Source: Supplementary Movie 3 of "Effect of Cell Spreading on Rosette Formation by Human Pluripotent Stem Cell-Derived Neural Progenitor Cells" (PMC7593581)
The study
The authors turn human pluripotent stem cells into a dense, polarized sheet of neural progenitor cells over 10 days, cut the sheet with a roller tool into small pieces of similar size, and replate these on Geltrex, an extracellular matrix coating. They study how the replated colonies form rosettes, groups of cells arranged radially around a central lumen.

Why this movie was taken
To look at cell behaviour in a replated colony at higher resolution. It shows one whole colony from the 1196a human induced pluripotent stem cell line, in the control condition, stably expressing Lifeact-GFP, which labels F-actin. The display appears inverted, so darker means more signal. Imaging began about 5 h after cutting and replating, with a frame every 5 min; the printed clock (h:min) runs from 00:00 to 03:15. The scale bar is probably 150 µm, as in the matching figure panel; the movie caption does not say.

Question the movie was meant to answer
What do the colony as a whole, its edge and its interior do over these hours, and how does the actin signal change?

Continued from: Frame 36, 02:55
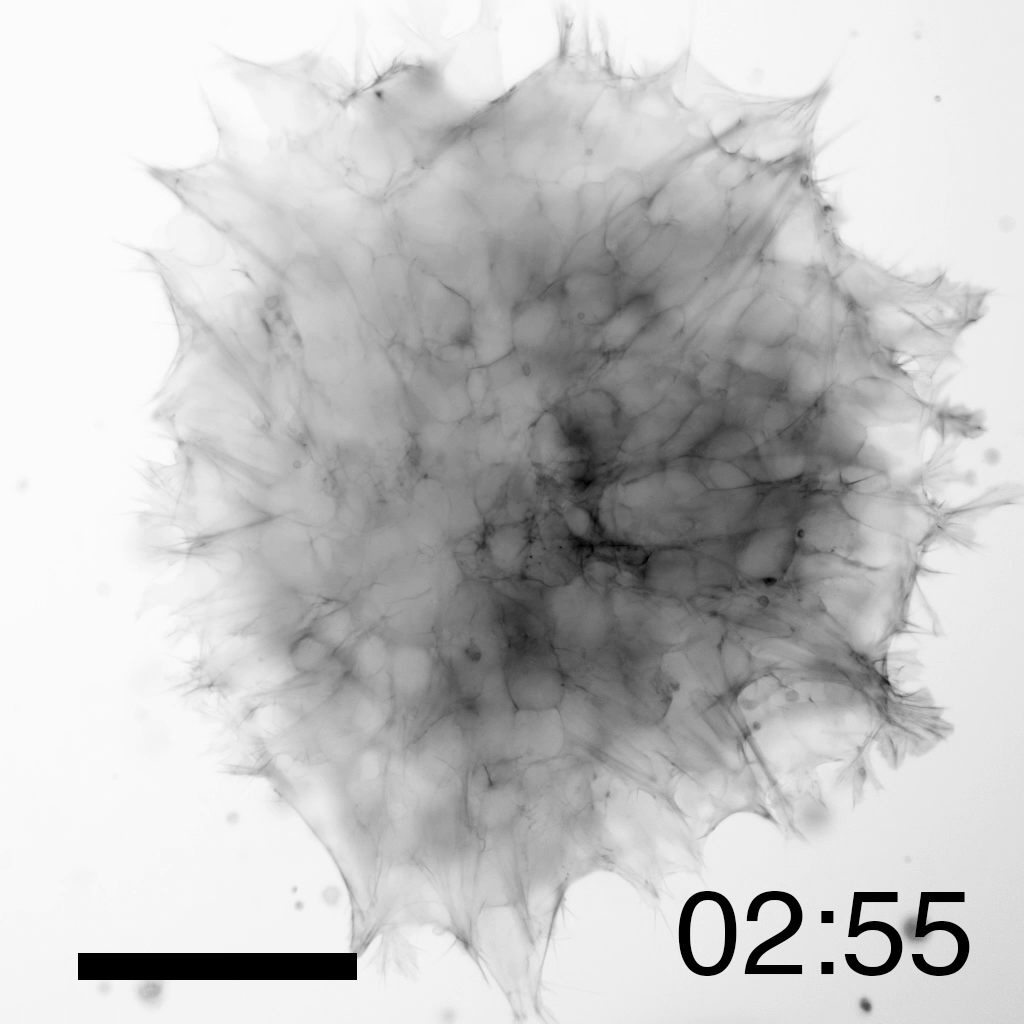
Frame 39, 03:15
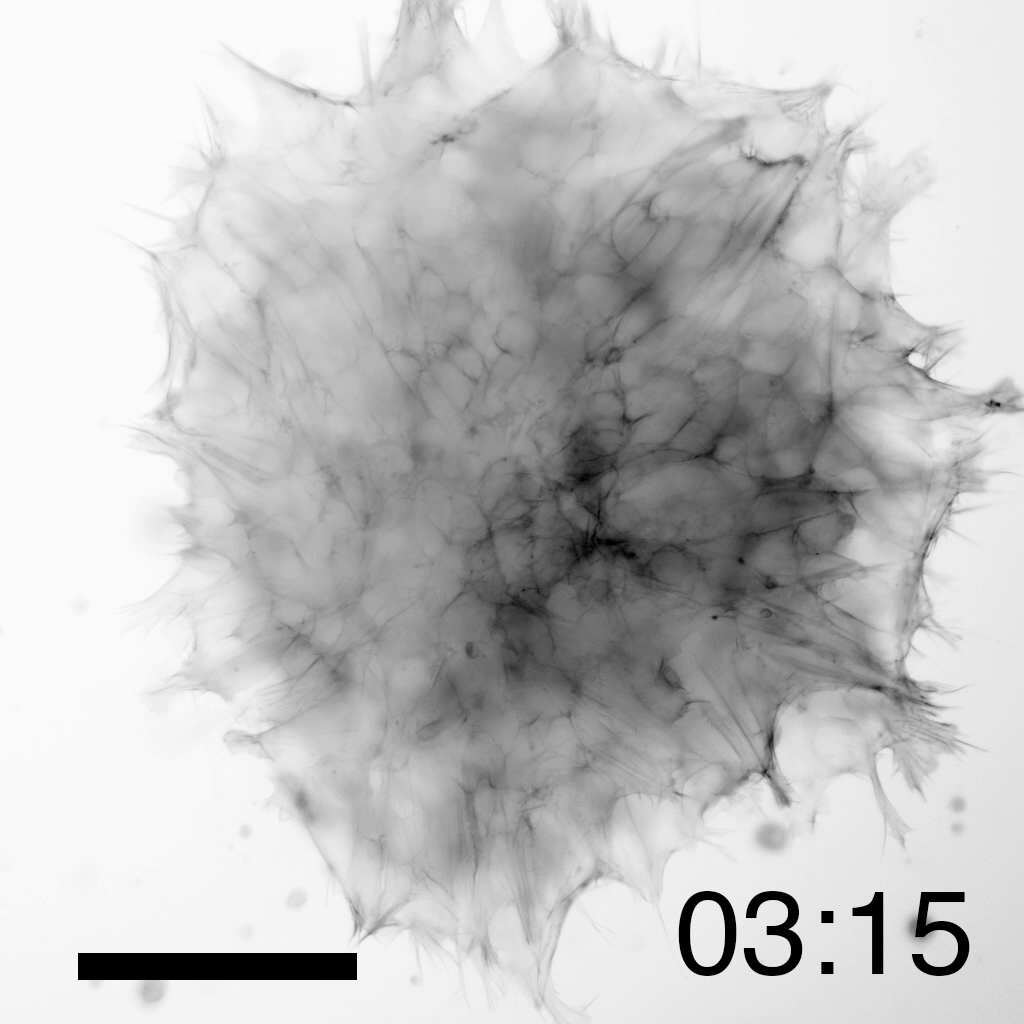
The colony is condensing actin at a thin protrusion and moving thicker tissue up to it, as if turning it into a firmer attachment. The lower prong is still long at 03:00 and reaches as far, though thinned, at 03:05, while actin condenses at its base; by 03:15, after a 10 min gap between frames, it has shortened to a dense stub. Bundles behind it converge on its base and the thicker tissue has advanced slightly, consistent with contraction against a holding adhesion. At the lower right corner, the fan is still a broad ribbed sheet at 03:05 but separates into streaks by 03:15, and its inward bundles persist. The flank above gains a more continuous actin-lined edge, another hint of recurring, local edge tension. Elsewhere, new protrusions extend at the top and upper right, some out of view, while the upper left corner withdraws after 03:05, so spreading remains uneven.

In the centre, strands converge on a compact, star-like focus at the oval's inner end. Fine actin structure in this region now stands out about twice as strongly as in the tissue around it, compared with roughly equal contrast at the start. Actin has stayed concentrated here for over two hours, making it a plausible site of apical clustering, but by the movie's end no ring of cells around a lumen is evident.

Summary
The colony is a cut piece of neural progenitor epithelium that re-adheres and spreads, probably by pairing protrusion with actomyosin contraction. Already attached at 00:00, it enlarges its footprint about 1.7-fold by 03:15, at a fairly steady pace. Spreading is lopsided: the margin moves out by about 80–95 µm on the right and upper right, beside the thickest tissue, but only about 15–30 µm along most of the left, if the scale bar is 150 µm. Edge cells extend spikes and fans, thin lamella bridges them, and thicker tissue follows, clearly at the upper right by 01:40. Most protrusions last only minutes. A few become lasting attachments, including the lower right corner, where bundles run inward from about 01:45 and sharpen after 02:10 while its tip collapses and regrows. The margin is drawn into concave, actin-lined arcs, which suggests tension. One edge cable forms on the right flank by 00:35 and breaks up after 01:00, so edge actin relocates rather than closing like a purse string.

Inside, polygonal cell outlines begin to replace scattered short bundles by 00:25, though focus may contribute. Dense actin foci lie near the centre from the start, consolidate from about 00:45 and remain concentrated there to 03:15, while individual strands turn over. This may be early apical clustering, but no rosette with a lumen is evident. In the companion movies of roller-cut colonies, the first marked rosettes appear about 8–8.5 h after cutting, just as this movie ends.

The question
The movie answers this partly. It is clear for the whole colony and its edge: 00:00, 01:40 and 03:15 show net outward spreading, strongest toward the right, with uneven, reversible protrusion, and 00:35–00:55 shows the transient cable. It is less clear for the interior. Lifeact signal shifts from scattered bundles (00:00) to outlines (00:25), a branched central cluster (00:50 onward), then a star-like focus beside aligned bundles (03:15); local actin contrast at the centre rises to about twice that of the surrounding tissue. Whether that cluster is apical remains unresolved, because thick tissue overlaps in projection, focus may change and no apical or junctional marker is present. Summed signal rises by roughly 30%, but this cannot be read as more F-actin, since display scaling, focus and reporter level could all contribute.

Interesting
1. The footprint grows about 1.7-fold in about 3 h, probably too fast for proliferation. The colony may be flattening as stacked cells move to the matrix: signal per area falls by about a quarter on average, and the thick side, with most tissue to supply, spreads furthest. I am fairly confident. Confocal volume measurements and nuclear tracking, with division blocked, would test it.

2. The pale oval beside the actin cluster grows from about 20 µm at 01:10 to about 80 µm long by 02:45, if the scale bar is 150 µm, which is much larger than most nearby outlines. That weakens my stretched-cell reading: it could be a very spread cell, several overlapping cells or a fluid space. I am unsure. Membrane and nuclear labels, z-stacks and ZO-1 or PODXL staining would distinguish these.

3. Late in the movie, long parallel bundles align with selected attachments at the lower right and upper right. Loaded adhesions may be organizing actin across several cells and guiding spreading. I am moderately confident. Paxillin imaging, traction force microscopy and laser cutting of bundles would test this, as would local inhibition of myosin.

